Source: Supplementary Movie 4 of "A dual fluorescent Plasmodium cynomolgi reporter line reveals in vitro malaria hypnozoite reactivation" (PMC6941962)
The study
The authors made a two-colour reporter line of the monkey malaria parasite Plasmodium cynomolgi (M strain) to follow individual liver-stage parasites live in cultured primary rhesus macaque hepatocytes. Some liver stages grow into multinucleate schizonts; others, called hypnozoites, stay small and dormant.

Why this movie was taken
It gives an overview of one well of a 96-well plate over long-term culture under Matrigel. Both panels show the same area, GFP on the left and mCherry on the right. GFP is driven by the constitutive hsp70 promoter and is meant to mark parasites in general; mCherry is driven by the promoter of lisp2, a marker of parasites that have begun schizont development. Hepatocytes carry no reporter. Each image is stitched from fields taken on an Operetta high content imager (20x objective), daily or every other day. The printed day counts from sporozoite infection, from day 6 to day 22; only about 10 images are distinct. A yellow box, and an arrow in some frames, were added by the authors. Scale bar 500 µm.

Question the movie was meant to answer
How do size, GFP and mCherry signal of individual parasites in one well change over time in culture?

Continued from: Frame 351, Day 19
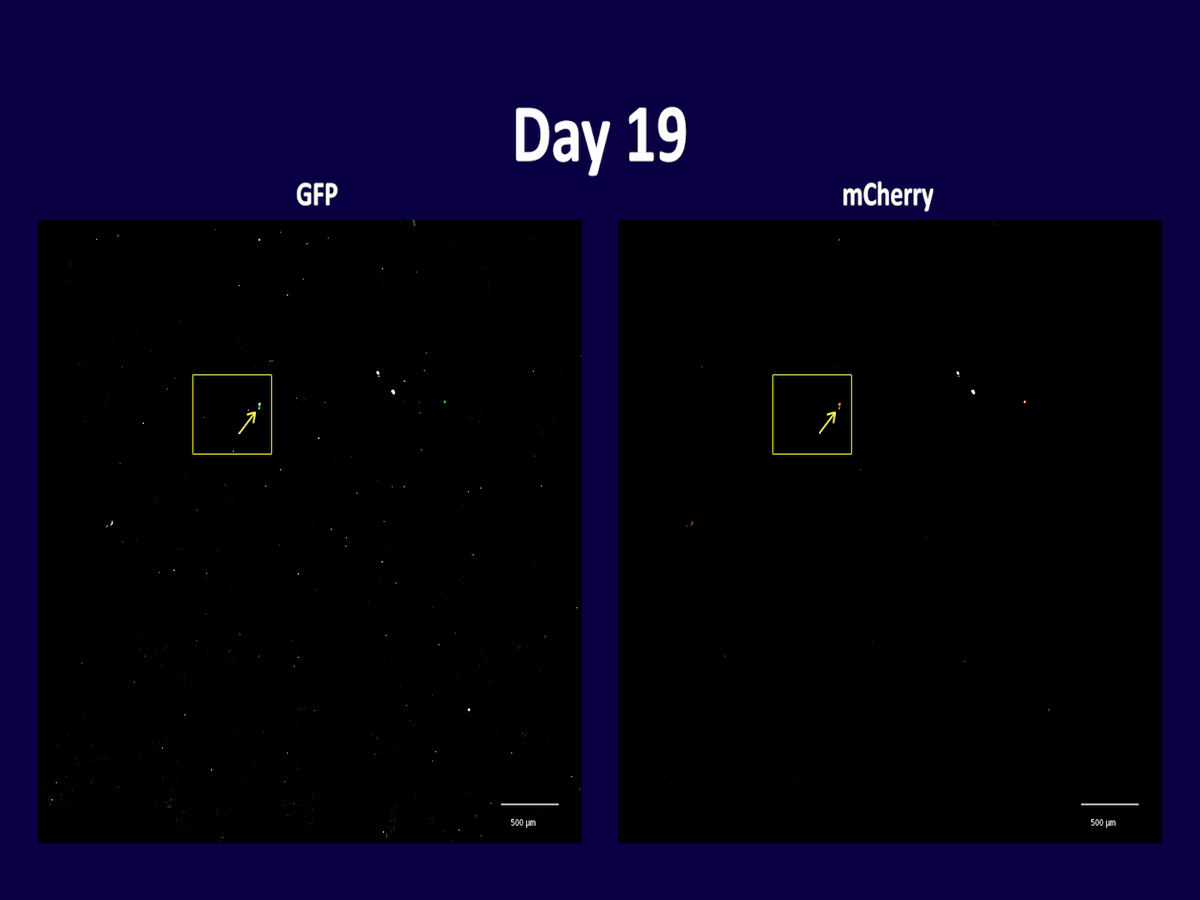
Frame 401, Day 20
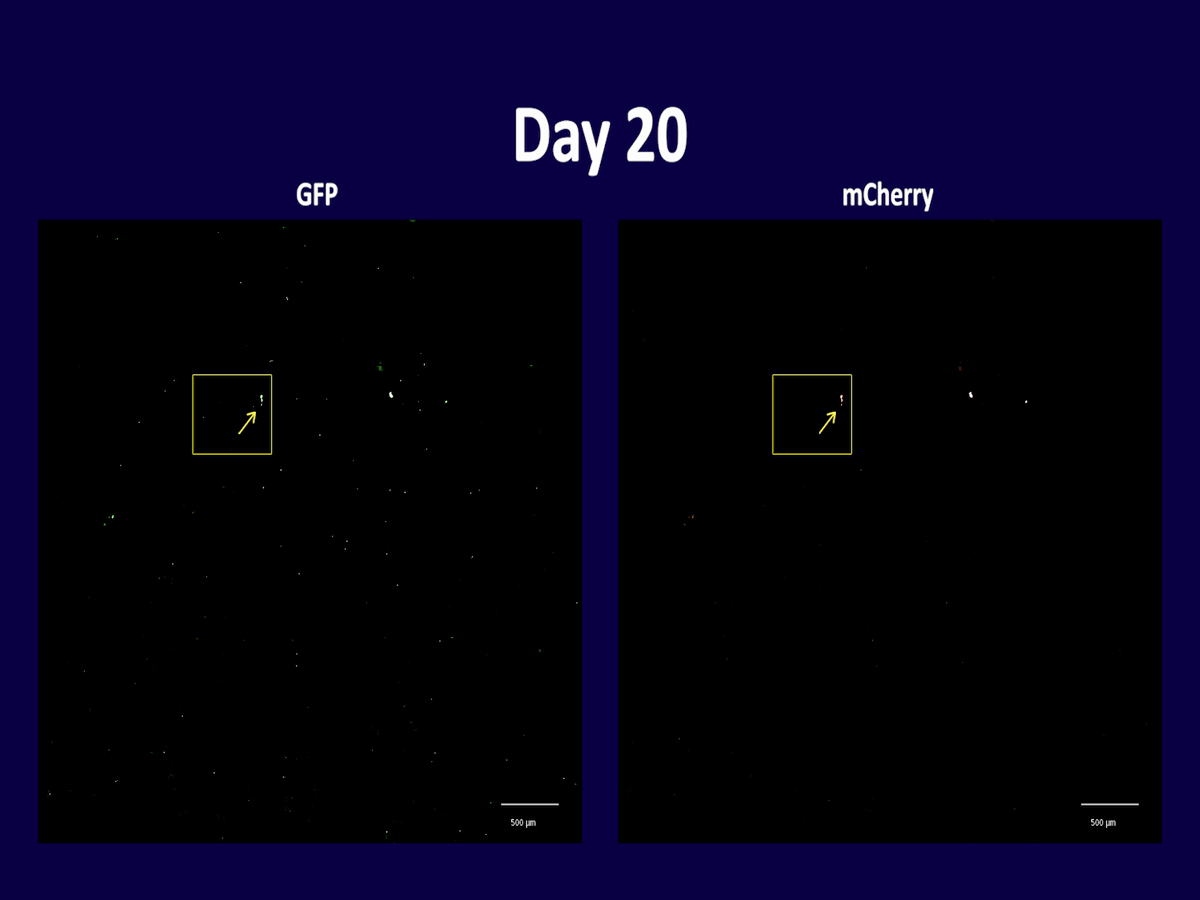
The arrowed parasite is still growing. It is longer and brighter in GFP, and its lisp2-driven mCherry has risen again, making three successive time points with the same trend. Such steady gain fits continuing nuclear replication and cytoplasmic growth in a parasite that was still tiny two weeks after infection, and strengthens the case for reactivation over a focus effect. Its segmented outline, now nearly 100 µm from end to end, could be a lobed schizont or closely packed parasites, which this magnification cannot separate; most of the signal lies in one main body.

Right of the box, the upper parasite of the pair has collapsed within a day into a dim, ragged GFP patch with almost no mCherry. It had already shrunk by day 19, so it was probably breaking down, either after merozoite release or through degeneration. Its partner stays bright in both channels, and the parasite beyond them has gained GFP while holding its mCherry, so local culture failure is unlikely. The far-left parasite is now three separate points with less total signal in both channels, supporting breakdown.

Many small GFP points still show no clear mCherry, so late growth remains confined to a few parasites.

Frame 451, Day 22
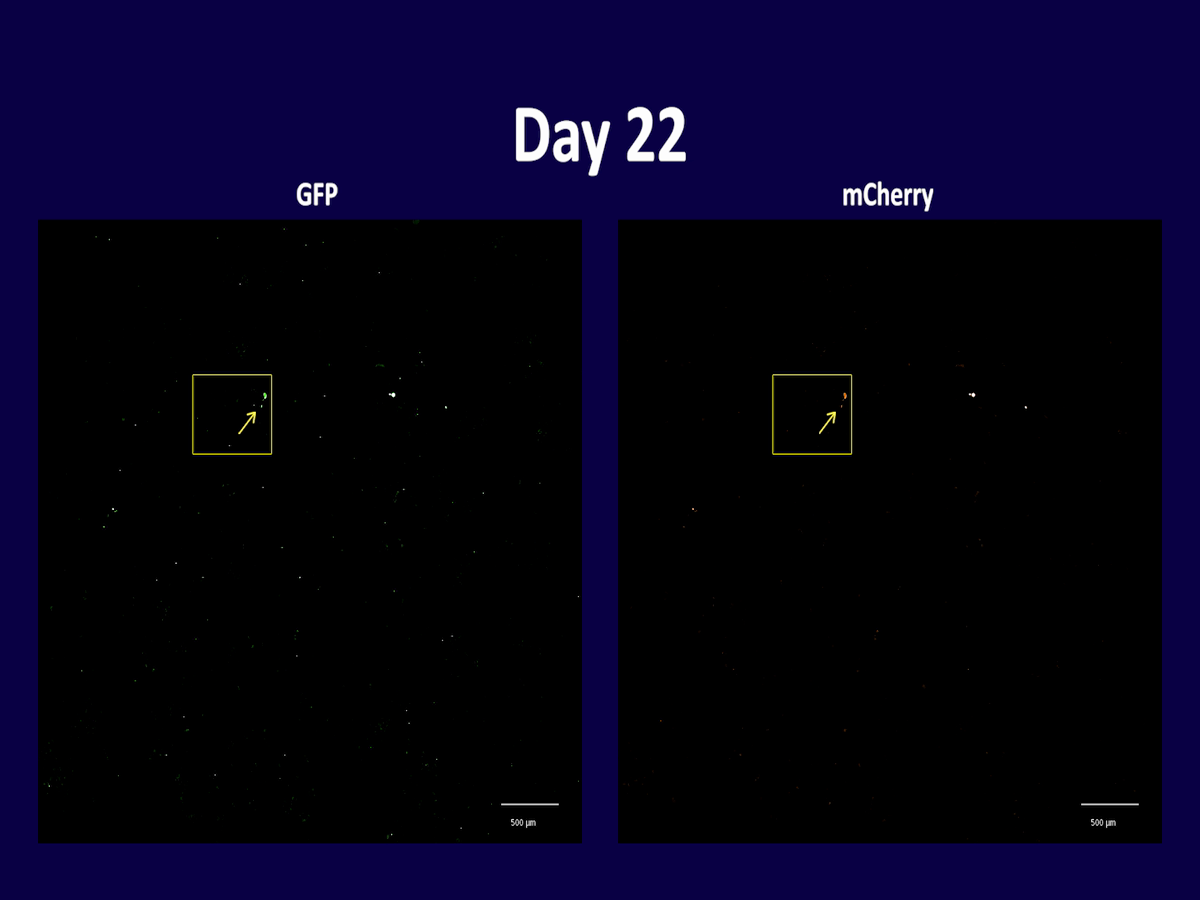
The arrowed parasite is still present as a schizont-like body at the last time point. Its main body is larger and rounder in GFP, but its lisp2-driven mCherry has stopped rising and is somewhat weaker than at day 20. Other mCherry-positive parasites right of the box kept or gained signal, so a well-wide dimming is unlikely; lisp2 activity may be levelling off, or the signal may be spread over a larger or less well focused body. The segmented outline has resolved into this body and one or two small points beside it, which could be neighbouring parasites or shed fragments. Tiny at days 14 and 15 and enlarging in GFP since, it behaves as a reactivating hypnozoite could, though nuclear replication and merozoite formation are not shown.

Right of the box, the ragged patch has faded to a trace, supporting breakdown. Its partner is larger and bright in both channels, with a small side projection, and the parasite beyond it persists. At the far left, one piece is now a compact point positive for both reporters, so the breakdown there may have left a surviving parasite or condensed debris.

Many small GFP points remain without clear mCherry, so most candidate hypnozoites have not visibly resumed growth by day 22.

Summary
*P. cynomolgi* sporozoites invade hepatocytes and either replicate as schizonts or remain small, as hypnozoites do. hsp70-driven GFP follows parasites generally, and lisp2-driven mCherry reports entry into schizont development. At day 6 the well held many small GFP points, nearly all with little mCherry. By days 8–10 a subset had grown and become strongly positive for both reporters, with some starting later than others. The largest schizonts of day 10 were gone by day 12, replaced by a second wave that had largely ended by day 14. These losses fit maturation and merozoite release, but host-cell death or detachment could look the same. Small GFP points with little or no mCherry persisted throughout, though fewer by the end. The arrowed parasite was tiny at days 14–15, gained GFP and weak mCherry by day 17, and rose in both to day 20; by day 22 its GFP body was larger but its mCherry had slipped back. This probably reflects hypnozoite reactivation. Most other small points showed no clear mCherry by the end.

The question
The movie answers this partly. Days 6, 8 and 10 show size, GFP and mCherry rising together in a subset, and days 10–14 show most of these parasites disappearing. Days 15, 17, 19 and 20 show the arrowed parasite growing and gaining both signals after a quiet period, and day 22 shows further GFP growth without further mCherry gain. Around half or more of the small GFP points can be matched from most images to the next, so many last, but individual fates over weeks are uncertain. Long sampling gaps hide how schizonts end, saturation limits size and intensity comparisons, and tiny points cannot be reliably told from debris. By day 22 the main boxed body lies roughly 100 µm from where the arrowed point began, so its identity depends on neighbour matching. It cannot be traced with confidence before day 14. Nuclear number and earlier dormancy are not shown.

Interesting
MCherry rose several-fold by day 17 in the arrowed, box-corner and far-left parasites, beyond the roughly 1.3-fold brightening of the whole image. They may share a trigger, such as a medium or hepatocyte change, or simply start independently. Confidence is low with so few parasites; compare start times across many wells with staggered medium changes.

Some parasites were lisp2-positive for days without becoming large. The one at the box corner was weakly positive from day 8, brightened at day 17 and was gone by day 19; another, right of the box, kept its mCherry from day 12 to day 22 while staying small. In fixed *P. cynomolgi* cultures, small LISP2-positive forms of constant size were seen to day 21 (PMC6542585). Turning on lisp2 may therefore not guarantee completed schizogony. Confidence is moderate for the pattern and low for the cause; image hourly with nuclear and host-viability dyes, and assay for merozoites.

Late in culture, parasites seem to shift by tens of micrometres to about 100 µm, and not all in one direction: the boxed and far-left bodies moved one way, the parasite beyond the pair right of the box another. The hepatocyte layer may be remodelling locally under Matrigel. Confidence is moderate, since stitching or mistaken identity could contribute; track labelled hepatocyte nuclei against fixed marks on the plate.

